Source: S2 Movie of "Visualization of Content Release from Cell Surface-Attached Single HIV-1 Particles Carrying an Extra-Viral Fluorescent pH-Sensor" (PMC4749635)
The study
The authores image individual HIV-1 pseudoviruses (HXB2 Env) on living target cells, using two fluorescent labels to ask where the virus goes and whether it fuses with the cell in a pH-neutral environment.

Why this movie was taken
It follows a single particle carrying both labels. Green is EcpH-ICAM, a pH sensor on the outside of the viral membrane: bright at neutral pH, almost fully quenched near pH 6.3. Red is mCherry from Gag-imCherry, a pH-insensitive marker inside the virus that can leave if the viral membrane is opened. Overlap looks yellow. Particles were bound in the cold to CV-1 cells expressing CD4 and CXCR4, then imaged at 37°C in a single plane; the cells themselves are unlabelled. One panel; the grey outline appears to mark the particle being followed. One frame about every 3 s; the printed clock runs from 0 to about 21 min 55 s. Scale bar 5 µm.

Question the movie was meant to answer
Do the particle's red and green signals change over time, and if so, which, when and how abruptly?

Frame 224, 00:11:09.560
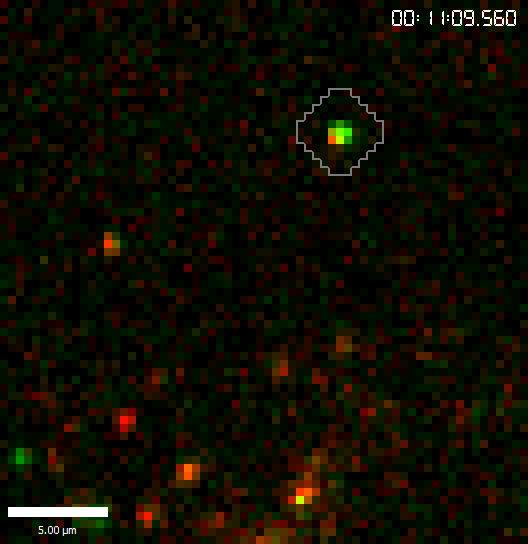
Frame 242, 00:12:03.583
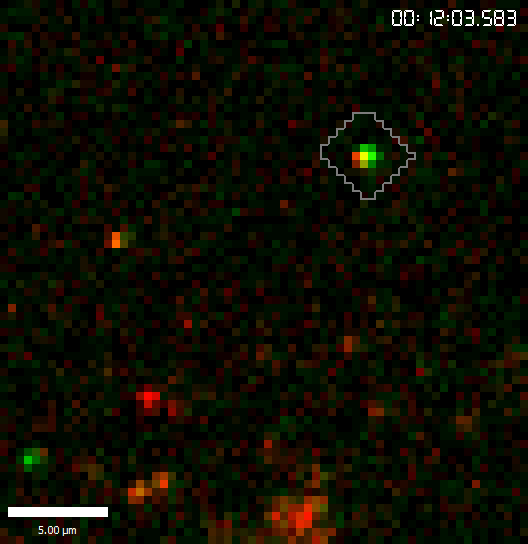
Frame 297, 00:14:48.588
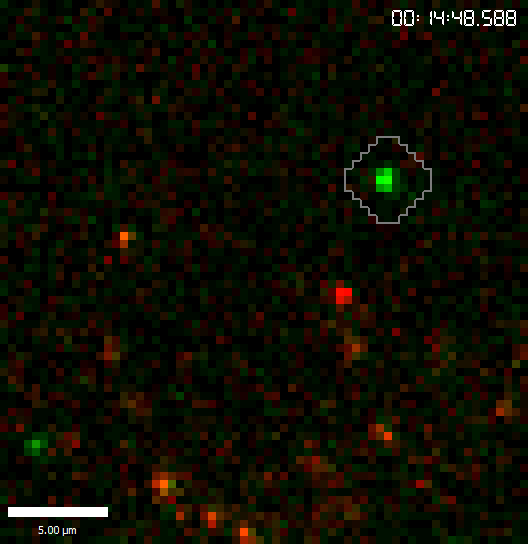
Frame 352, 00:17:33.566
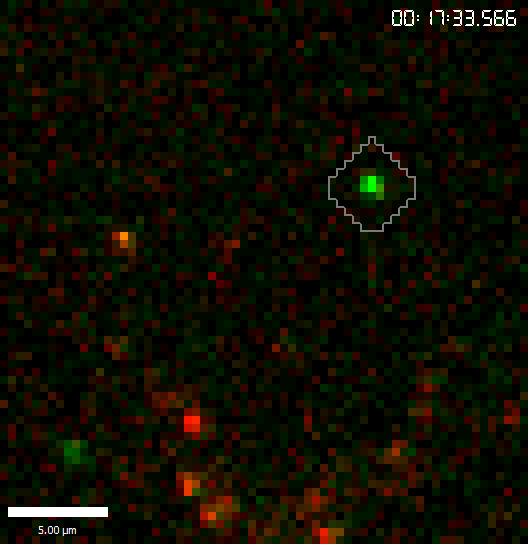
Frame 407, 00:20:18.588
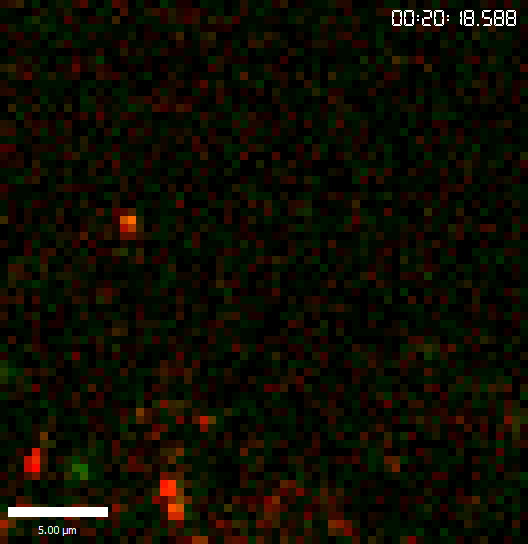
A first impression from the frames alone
Opened virus keeps its membrane sensor compact, bright and unquenched for over five minutes. Seen: mCherry is mostly lost within one 3 s interval (831 to 834 s), while EcpH-ICAM stays compact and bright until about 1149 s. Known: mCherry escape needs a hole in the viral membrane, and full merger with the plasma membrane should let the sensor diffuse away. Inference: virolysis with the envelope left whole is the simplest reading. A restricted pore, or fusion inside a small neutral endosome, would also retain the sensor. The neutral state lasting this long after opening is the informative part.

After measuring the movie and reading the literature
Leaky virus keeps its outer pH label
One labelled HIV-like particle suddenly loses its inner red label but keeps its outer green pH label at full brightness for about five minutes before the green fades, which is the event the authors made the movie to show and which they put down mostly to leaks in the virus membrane.

What is not tested comes first: nothing in this movie identifies why the particle opened, or whether it was on the surface or in a vesicle. No inhibitor, acid pulse, lipid dye or cell outline is available for it.

The event itself is real, in one of one followed particle. Red mCherry is nearly steady for almost 14 minutes (mean 855), then reads 777, 304 and 16 in frames 278, 279 and 280, and stays at zero. 'Mostly lost within one 3 s interval' is fair; the loss is finished within two.

Green does not respond. It averages 1408 before and 1420 after, and the spot keeps its width (0.886, then 0.887 pixels). Because the brightest green pixels are clipped, I also measured the pixels around the core, where a spreading sensor would show: 26.1 before, 26.0 and 26.9 after. A neighbour keeps both colours. Green finally falls from frame 385 with a time constant near 21 s, about 5.3 minutes after release.

Of two other movies, one repeats it. In S3, on bare glass, red vanishes in one frame while green stays at 1439 (1502 before) with unchanged width for the remaining 16 minutes. There, fusion with a cell is impossible. S1 shows the reverse, green quenching with red kept. So a bright sensor for minutes after release is what a leaky but still compact particle can do, and the long neutral period is not informative by itself.

The source paper says this. It cites S2, plots four such traces (Fig 6B, 6C, 7B, 8B) and concludes that most, if not all, such events are spontaneous membrane defects, since release persists with AMD3100, without CD4 and on glass. Fig 6C even shows later green loss. The same group's 2023 paper keeps that reading of the 2016 events.

The first reader's conclusion agrees, but the reasoning is weak. Surface fusion was assumed to disperse the sensor; the source's Fig 2A and the 2023 paper both expect green to remain. Retention therefore does not separate lysis from fusion. The controls must, and they are thin: about 12, 4 and 2 events, with p = 0.79 and 0.25 in my tests. The rates do fall with inhibitor and without CD4. I give lysis 70% for this particle and all fusion routes about 25%.

Movement halves near release, but it was already slowing and one arbitrary time in ten shows as large a drop. I claim no link. The finding is already in the source paper and scores low.

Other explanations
1. Env-mediated fusion in a pH-neutral endocytic vesicle, about 18%. FOR: predicts retained green then quenching; the same group's 2023 study with revised labelling found about 90% of fusion events in such vesicles in TZM-bl cells, sensitive to inhibitors. AGAINST: inhibitor and no-CD4 counts for this preparation, though small; the 2023 paper says the 2016 events were interpreted as virolysis. The authors also argue that release into a small vesicle would not make red vanish at once, which concerns lysis in a vesicle, not fusion.
2. Plasma-membrane fusion with sensor retained, about 7%. FOR: the source paper's own Fig 2A draws fusion at the surface as yellow to green, and the 2023 paper expects EcpH to persist on surface fusion, using DiD loss as the diagnostic. So the first reader's premise that merger should remove the sensor is not secure. AGAINST: same inhibitor counts; no spread over 5 min. The source also admits fast EcpH diffusion could make such events invisible.
3. Restricted or transient pore, about 4%. AGAINST: complete loss within 6 s. FOR: the authors allow small or transient defects.
4. Imaging artefact, about 1%. AGAINST: green and neighbour unchanged at the same frames.

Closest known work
Nearest: PMC4749635 (source, opened): same event, movie and explanation; the reader's inhibitor, no-CD4 and glass tests are already done there. Left over: only the 5.3 min interval and the spot-width numbers for this one particle, which are measurements, not a new finding.
PMC10510587 (opened at passages): same content marker and sensor plus DiD; content lost with EcpH retained, read as inhibitor-sensitive fusion, mostly in neutral vesicles; attributes the 2016 events to virolysis linked to excess EcpH-ICAM. Differs in label ratio, cells and lipid marker.
PMC3739801 (opened at passages): saponin pores release a Gag-based content marker from single pseudoviruses. Differs: imposed lysis, no extra-viral sensor.
PMC3297528 and PMC3878761: seen in search only, not opened.

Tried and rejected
Green widening or loss at release, by totals and by the ring around the clipped core: none. Red return: none. Lamp or focus, by a neighbour: no. Motility change at release: not separable from the slow decline. Fisher tests on event counts read back from Fig 7A percentages: not significant, but too few events to rule fusion out; the HBSS 0.21% does not correspond to a whole number of 592 particles, so the published values may be averages and my counts approximate. The S3 width in a check used a wrong formula and was replaced by a check. Red-green offset of about 0.4 px in x noted, not pursued.

